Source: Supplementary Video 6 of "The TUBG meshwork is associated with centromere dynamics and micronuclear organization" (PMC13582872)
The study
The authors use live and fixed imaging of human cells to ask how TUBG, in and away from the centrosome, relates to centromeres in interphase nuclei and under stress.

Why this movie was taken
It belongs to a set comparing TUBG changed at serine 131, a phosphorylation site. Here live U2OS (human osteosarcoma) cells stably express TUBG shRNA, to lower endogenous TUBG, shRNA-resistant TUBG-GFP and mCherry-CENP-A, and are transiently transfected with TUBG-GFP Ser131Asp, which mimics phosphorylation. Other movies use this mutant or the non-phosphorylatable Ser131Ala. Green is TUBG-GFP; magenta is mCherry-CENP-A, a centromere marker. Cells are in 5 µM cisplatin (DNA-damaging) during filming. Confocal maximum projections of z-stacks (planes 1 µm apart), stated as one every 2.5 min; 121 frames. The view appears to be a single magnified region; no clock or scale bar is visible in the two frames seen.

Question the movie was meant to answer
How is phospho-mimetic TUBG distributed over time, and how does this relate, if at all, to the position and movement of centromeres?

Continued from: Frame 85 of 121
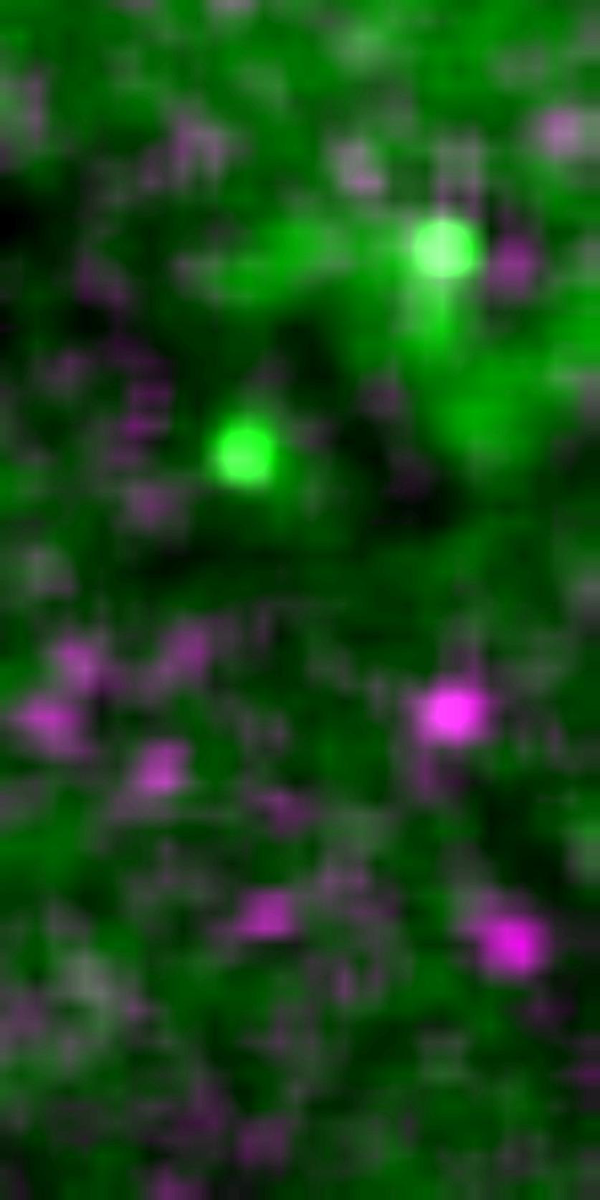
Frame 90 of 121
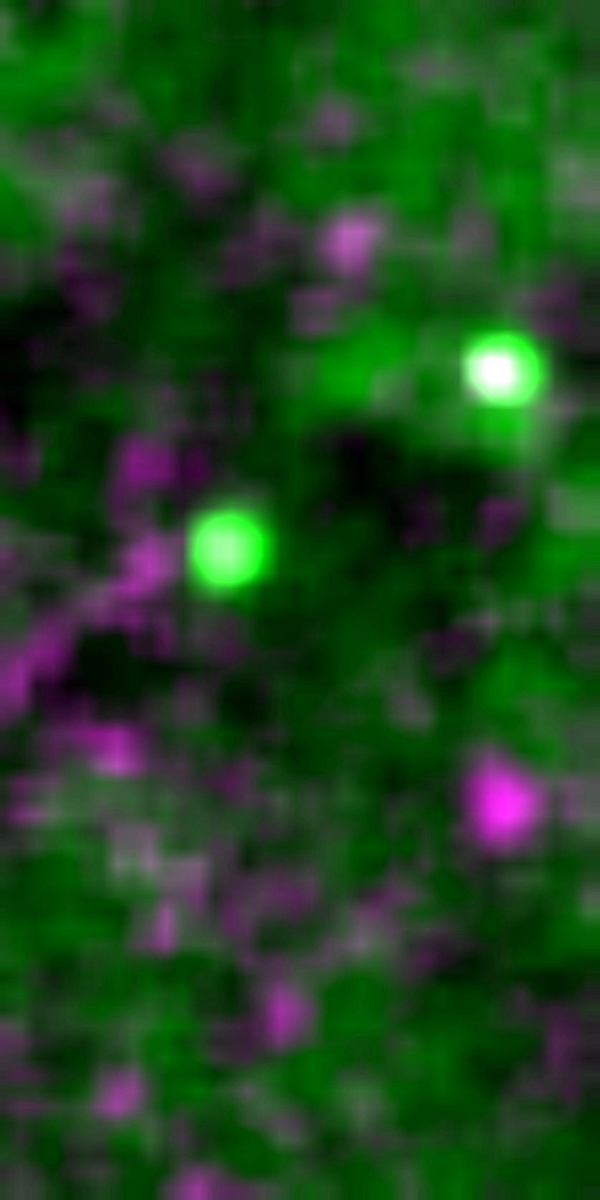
The two TUBG foci persist for these 12.5 minutes and keep their compact, round form, while the second enlarges by about half or more, so TUBG is probably still accumulating there. Persistence and growth fit centrosomes, but fit assembling TUBG-GFP foci equally well, and nothing here tests for centriole proteins. Both move downward with the dominant centromere and a weaker one below it, most strongly between frames 89 and 90, as expected if TUBG foci and nucleus are carried together or the field drifts.

Against that shared motion, the first focus stays roughly in register with the dominant centromere. The second swings sideways, and the gap between the foci widens unevenly by 15 to 20%. It therefore seems the more mobile of the two, but makes no second excursion like that at frames 84 to 85. Its elongation at frame 88 is transient.

CENP-A-channel signal seems to overlap the first focus at frames 86, 87 and 90, but not clearly at 88 or 89, although TUBG stays equally bright. A lasting association is therefore unsupported; passing overlap in depth is likelier. Weak CENP-A patches lie beside the second focus by frame 90, while the dominant centromere still shows no TUBG enrichment.

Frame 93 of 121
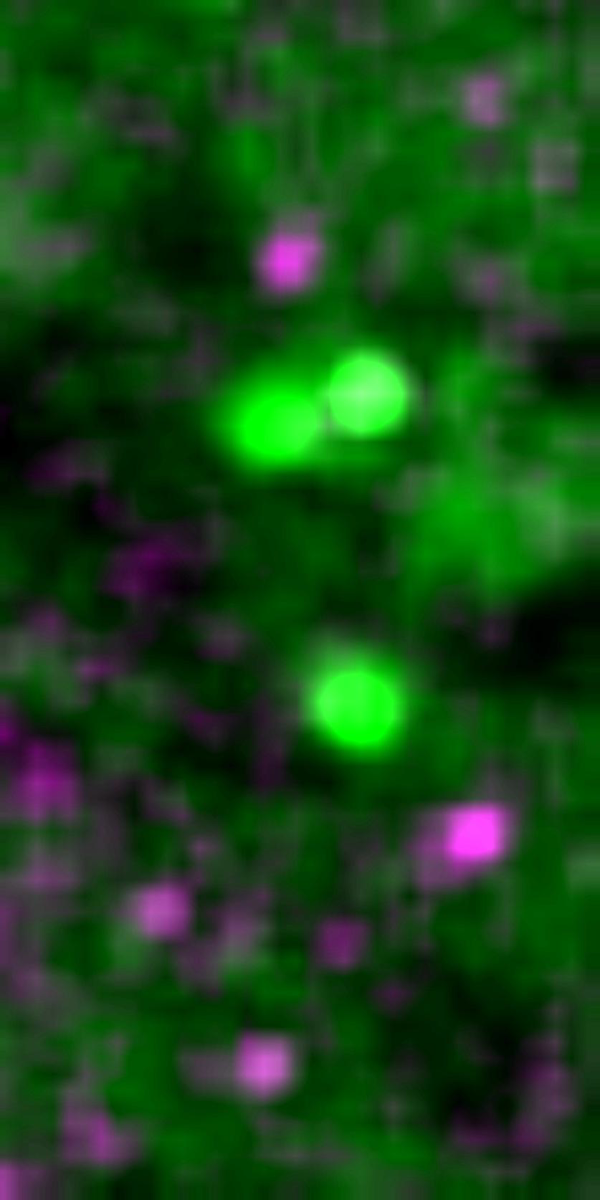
At least three compact TUBG bodies are now present, so the second focus probably contained two overlapping bodies that came apart. It broadens slightly by frame 91 and is enlarged and two-lobed at frame 92. At frame 93 one focus lies lower and two nearly touch above, where the first focus seems to have been joined by a released body. Identities across that last 2.5-minute step are uncertain, and entry of a third body from another depth, or a newly formed one, is possible.

A growing number of round bodies that move separately is what mobile TUBG-GFP foci would give. Separating centrioles of duplicated centrosomes could also explain three bodies, as could extra centrosomes, which DNA crosslinking induces in other cells [PMC3798185].

The dominant centromere and a weaker one above the TUBG bodies keep nearly the same spacing while the bodies rearrange. The lower body lies at about half the second focus's earlier distance from the dominant centromere, but a gap remains and the centromere shows no matching displacement, so coupling is unsupported.

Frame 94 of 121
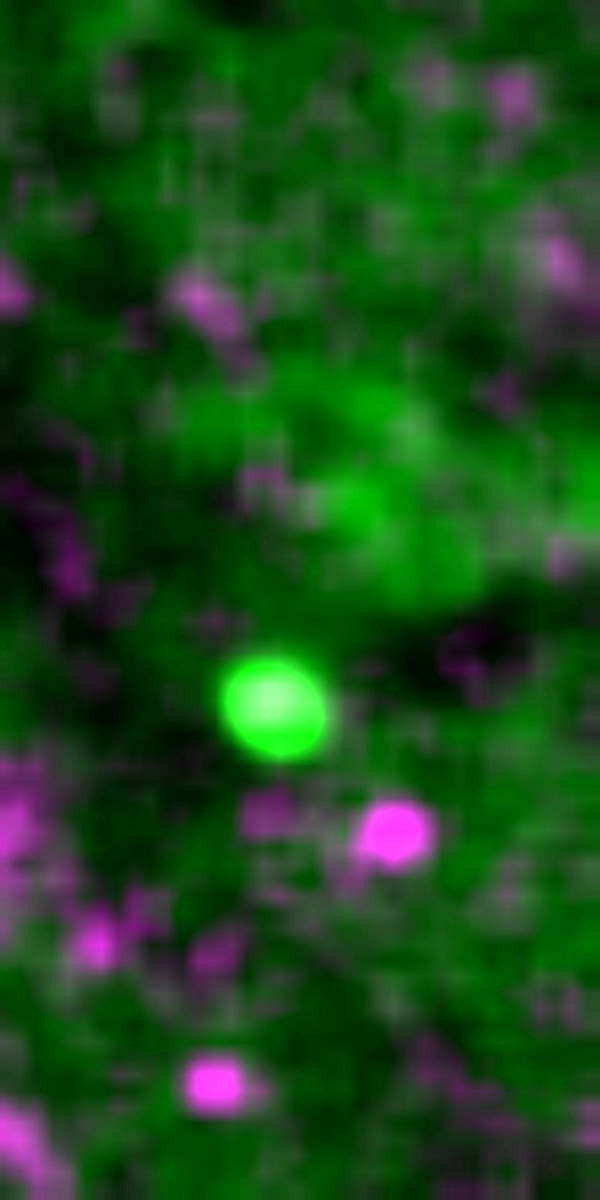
The TUBG bodies go from three to one within 2.5 minutes, so the missing two have probably moved, either onto the remaining body or out of the imaged depth or field; abrupt dissolution cannot be excluded if these are TUBG-GFP foci rather than centrosomes. The remaining body keeps almost exactly its offset from the dominant centromere as both shift sideways, so it is probably the lower body of frame 93. It now covers about half as much area again, with a pale core like that of one missing body. This favours overlap with at least one of them, but a projection cannot show fusion.

The TUBG-rich area and most matched CENP-A foci also shift sideways, by unequal amounts, so the shared offset is better explained by common carriage than by coupling to the centromere. Such abrupt rearrangement shows that the first focus, which had kept in register with the dominant centromere, was not firmly tethered, and it suits mobile TUBG-GFP foci. A gap still separates TUBG from the dominant centromere.

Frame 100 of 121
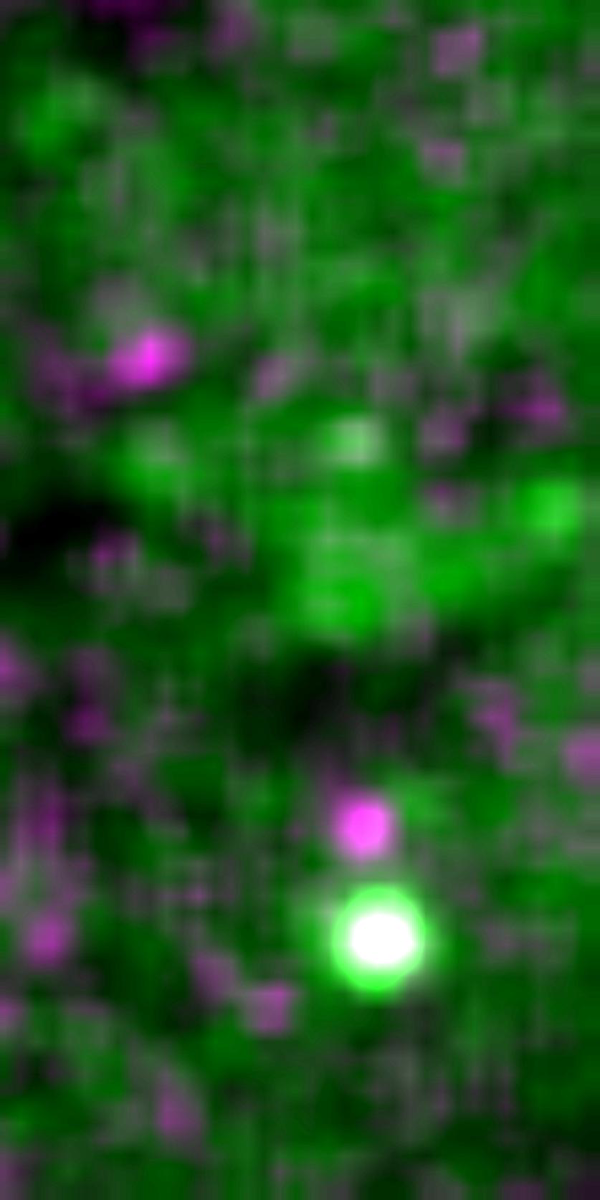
The compact TUBG body crosses to the far side of the dominant centromere within 5 minutes, while the centromere barely moves, so the body can travel independently of it. From frame 94 to 95 they keep their offset; at frame 96 two TUBG lobes overlap the centromere's expected position, and by frame 97 one body lies beyond it. It then stays on that side at a varying distance, ending close beneath it. The second lobe suggests another body was still overlapping, though which one persists is uncertain.

A TUBG-GFP focus or a centrosome gliding over or under the nucleus, perhaps driven by microtubule motors, would look like this in projection.

The body's core has strong CENP-A-channel signal at frames 95 and 98 to 100, when the dominant centromere is separate. Signal moving with the body weakens my earlier explanation of passing overlap. GFP bleed-through now seems likelier than associated CENP-A, because in a companion recording bright foci far out in the cytoplasm, away from any centromere, show it too; its drop at frame 97 remains unexplained. Its passage shows no sustained pulling of the dominant centromere.

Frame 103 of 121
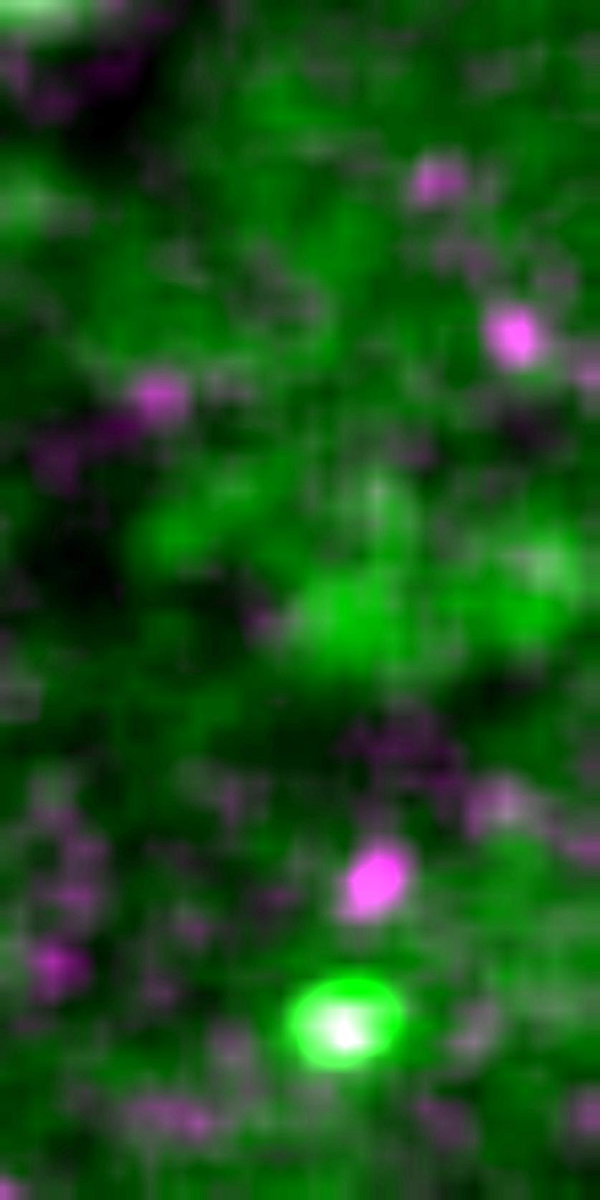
The TUBG body again moves relative to the dominant centromere, now away from it. From frame 100 to 101 both shift downward together, as does the TUBG-rich area, so that step is mostly common carriage. By frame 102 the body has moved farther down and sideways while the centromere stays almost in place, widening their separation by about a quarter. It holds at frame 103 as the body slides a little more sideways, so their close approach at frame 100 was not lasting capture.

The body also changes from round to oval, its long axis turning from nearly upright through oblique to nearly sideways. Two unresolved bodies turning about each other, perhaps a centriole pair, would look like this, as might a tumbling aggregate. Its CENP-A-channel core is off-centre at frames 101 and 103, so uniform bleed-through fits less well, although bleed-through from the brighter of two bodies would still work.

Another TUBG structure shows faintly at the upper edge by frame 101 and is bright by frames 102 to 103, possibly one of the missing bodies or an unrelated TUBG-rich structure.

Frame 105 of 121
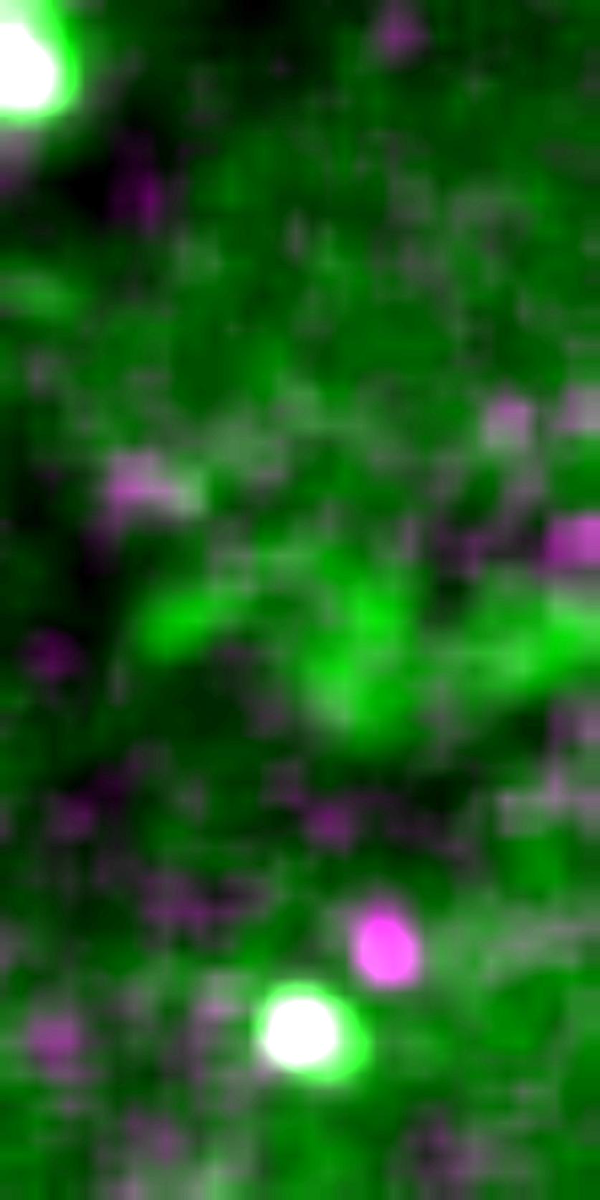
The TUBG body turns back toward the dominant centromere, mostly by frame 104: it moves slightly upward while the centromeres and the TUBG-rich area shift down. By frame 105 it is carried down too, and the gap has closed by about a fifth. Approach and retreat without merging fit a mobile TUBG focus or a centrosome wandering beside the nucleus better than stable attachment. The centromere moves down about as expected from common carriage, and its dimming at frame 104 is probably a focus change.

The body rounds up, its core brightens in both channels, and by frame 105 a small TUBG lobe shows on its lower side, consistent with two overlapping bodies or centrioles turning.

The upper TUBG structure, now larger and brighter, enters and then travels with nearby centromeres. It could be a missing body, another centrosome or an aggregate. Its core also carries strong CENP-A-channel signal without a recognisable centromere, which favours bleed-through or display saturation over associated CENP-A at both.

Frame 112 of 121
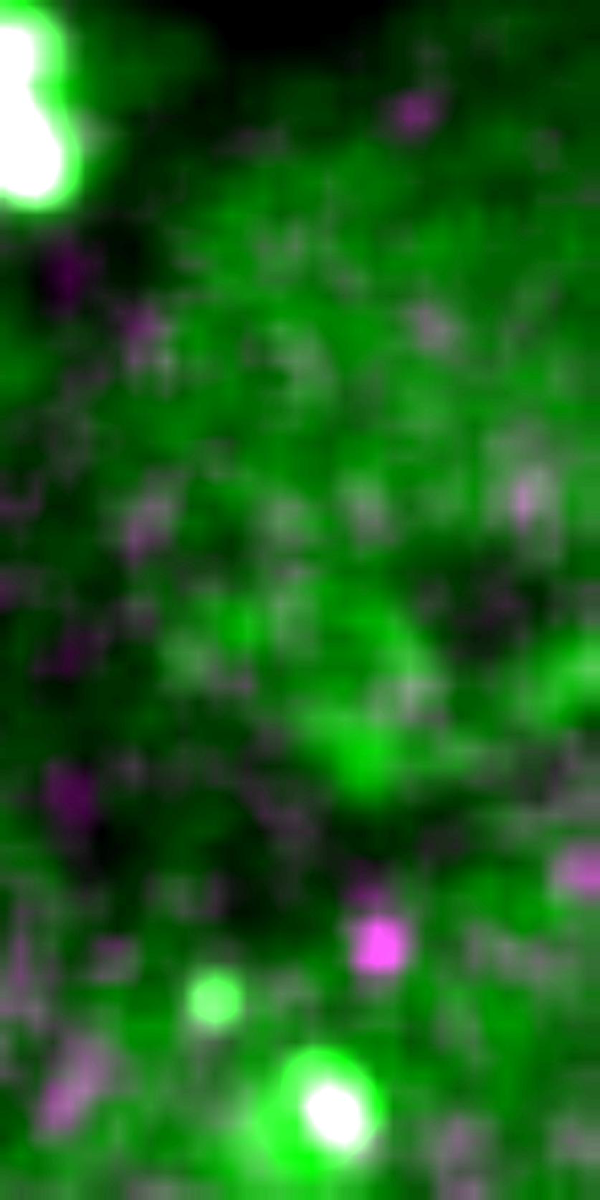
The TUBG body drops beneath the dominant centromere and away from it, and their separation grows by about half, so the recent approach was again not capture. Its clearest independent step is between frames 106 and 107, when it drops while the centromere stays level. The gap then fluctuates until frame 111 and widens again at frame 112, when the body also puts out a TUBG-bright lobe on its outer side. Over the whole interval the TUBG-rich area and several upper CENP-A foci also shift down while the dominant centromere ends almost where it began, so deformation or tilt probably contributes.

A smaller round TUBG body is clear by frame 111, perhaps foreshadowed by a faint spot at frames 108 and 109, and at frame 112 drops faster than either neighbour. Meanwhile the upper structure becomes two-lobed. Four bodies could be separating centrioles, extra centrosomes or TUBG-GFP foci; their unequal sizes and the small one's mobility favour foci or aggregates. The small body is pale without being saturated, so display saturation alone does not explain its CENP-A-channel signal; bleed-through or associated CENP-A remain possible. Diffuse TUBG-GFP keeps rising across most of the field, so the bodies do not grow by draining it.

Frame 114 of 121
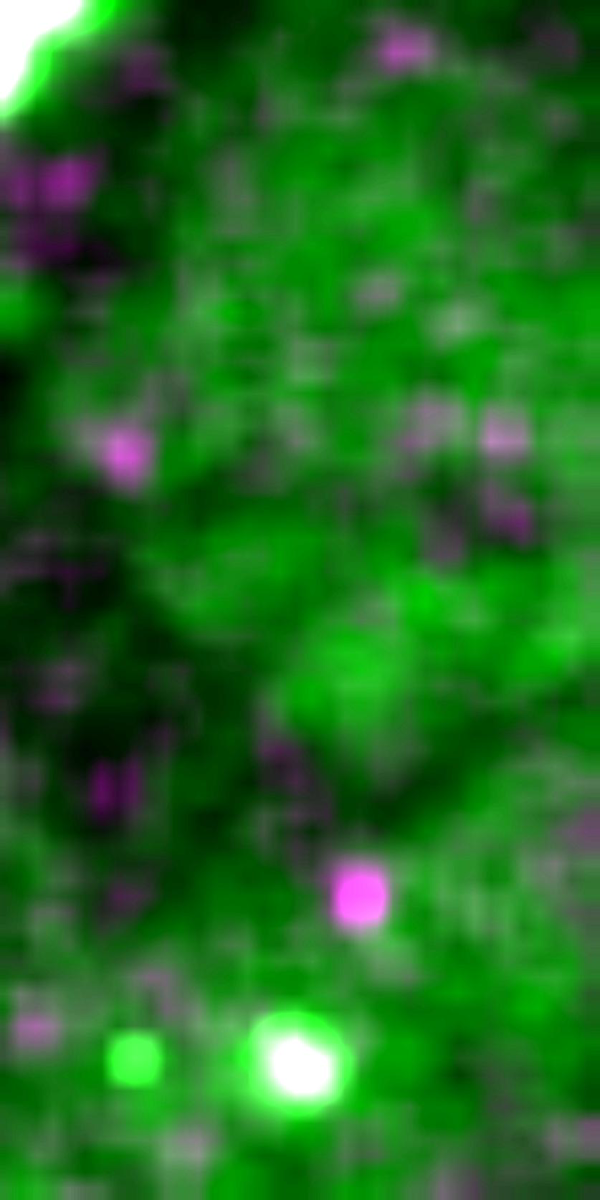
The small TUBG body moves against the general flow, so it is not simply carried along, whereas the larger body now travels with the dominant centromere. Over these 5 minutes the centromere, the larger body, the TUBG-rich area and a matched upper CENP-A focus all shift upward, by unequal amounts. The larger body's separation from the centromere changes only by about 5%, and common carriage explains this better than coupling, given its earlier excursions.

The small body descends and moves outward at both steps, widening its gap to the centromere by over half. It swings around the larger body yet stays at a similar distance from it. A loosely tethered centriole might do this, but so might an aggregate on its own path.

Its CENP-A-channel signal drops by frame 113 while TUBG stays bright, arguing against stably associated CENP-A; variable bleed-through or passing overlap remains possible. The upper structure is sliding out of view, which is not evidence of disassembly. The dominant centromere still shows no TUBG enrichment.

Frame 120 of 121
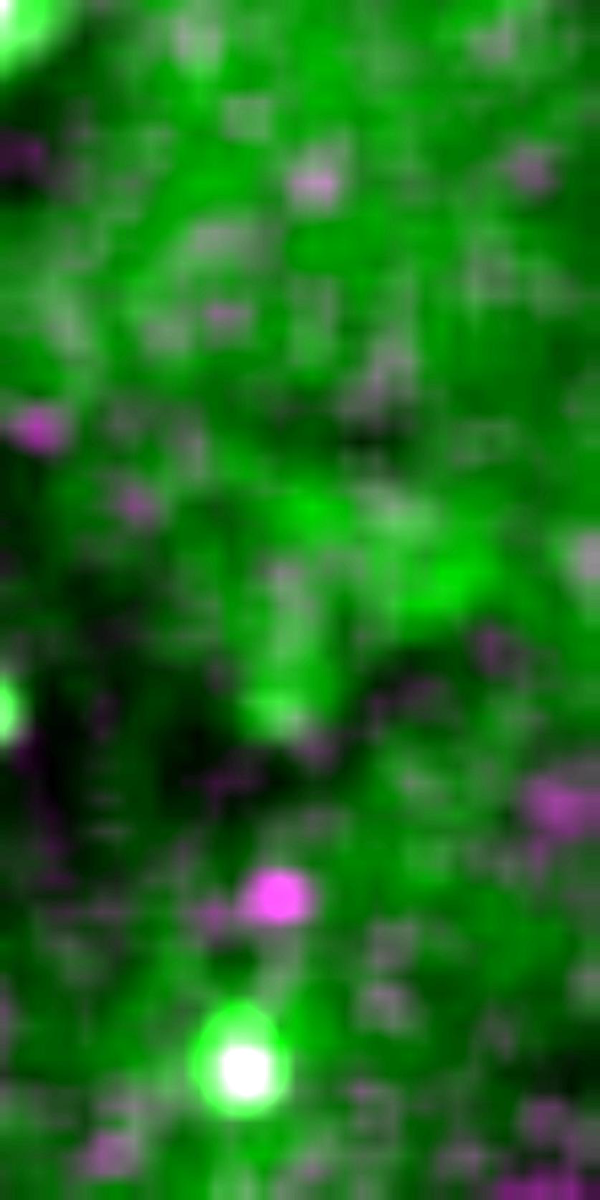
The small TUBG body leaves its larger neighbour, which weakens the loose tether I suggested at frame 114. It first closes in at frame 115, then climbs outward until almost level with the dominant centromere, and by frame 119 its gap to the larger body is about 60% wider than at frame 114. A body at the field edge in frame 120 would require a far bigger step, so it may be the same one transported rapidly, perhaps by microtubule motors, or another entering. A mobile centriole or a TUBG-GFP aggregate remains possible.

The larger body briefly nears the centromere at frame 116, then returns to nearly its original separation while both drift sideways with the upper CENP-A foci, so capture is again unsupported. Its change from a sideways to an upright oval suggests turning or unresolved bodies; the lobe at frame 116 is transient.

The small body's CENP-A-channel signal returns strongly at frames 118 and 119 as its TUBG brightens, favouring bleed-through. The dominant centromere still gains no TUBG.

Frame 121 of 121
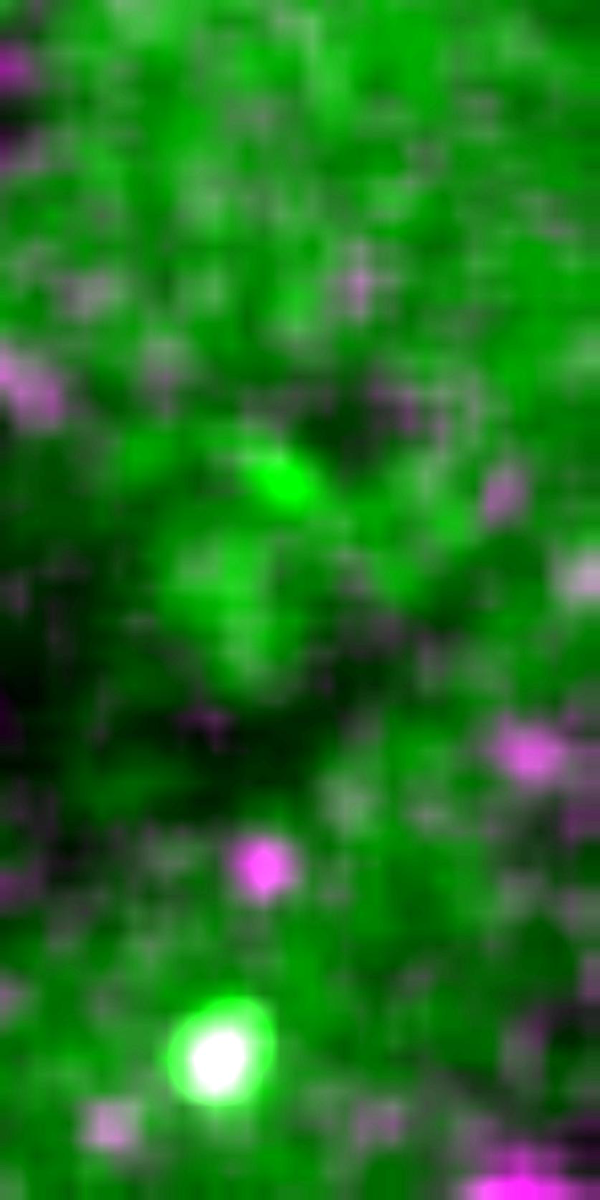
The larger TUBG body lags as the rest of the scene shifts, ending as it has mostly behaved: near the dominant centromere but not tied to it. Over these 2.5 minutes that centromere, several other matched CENP-A foci and the TUBG-rich area all move upward, most of them also sideways, by unequal amounts, as in a shifting and perhaps tilting nucleus or cell. The body moves sideways too but rises much less, so its gap to the centromere widens by about 10%. Its outline turns oblique, still consistent with two unresolved bodies or centrioles turning. Within the TUBG-rich area a short, bright TUBG rod now stands out, a local accumulation whose identity is unclear.

The body at the field edge and the upper structure are gone. Both lay where the shared shift would carry them out, so neither need have disassembled, but the small body's fate stays unresolved.

Across the five hours, diffuse TUBG-GFP first fades and then climbs to about twice its starting level, and phospho-mimetic plus wild-type TUBG forms mobile bodies, probably assembled foci or aggregates, possibly centrosomal, that pass near centromeres without visible lasting enrichment on the dominant one or sustained pulling. A single projected region cannot exclude weaker or transient contact, or show that cisplatin or Ser131Asp caused this behaviour.

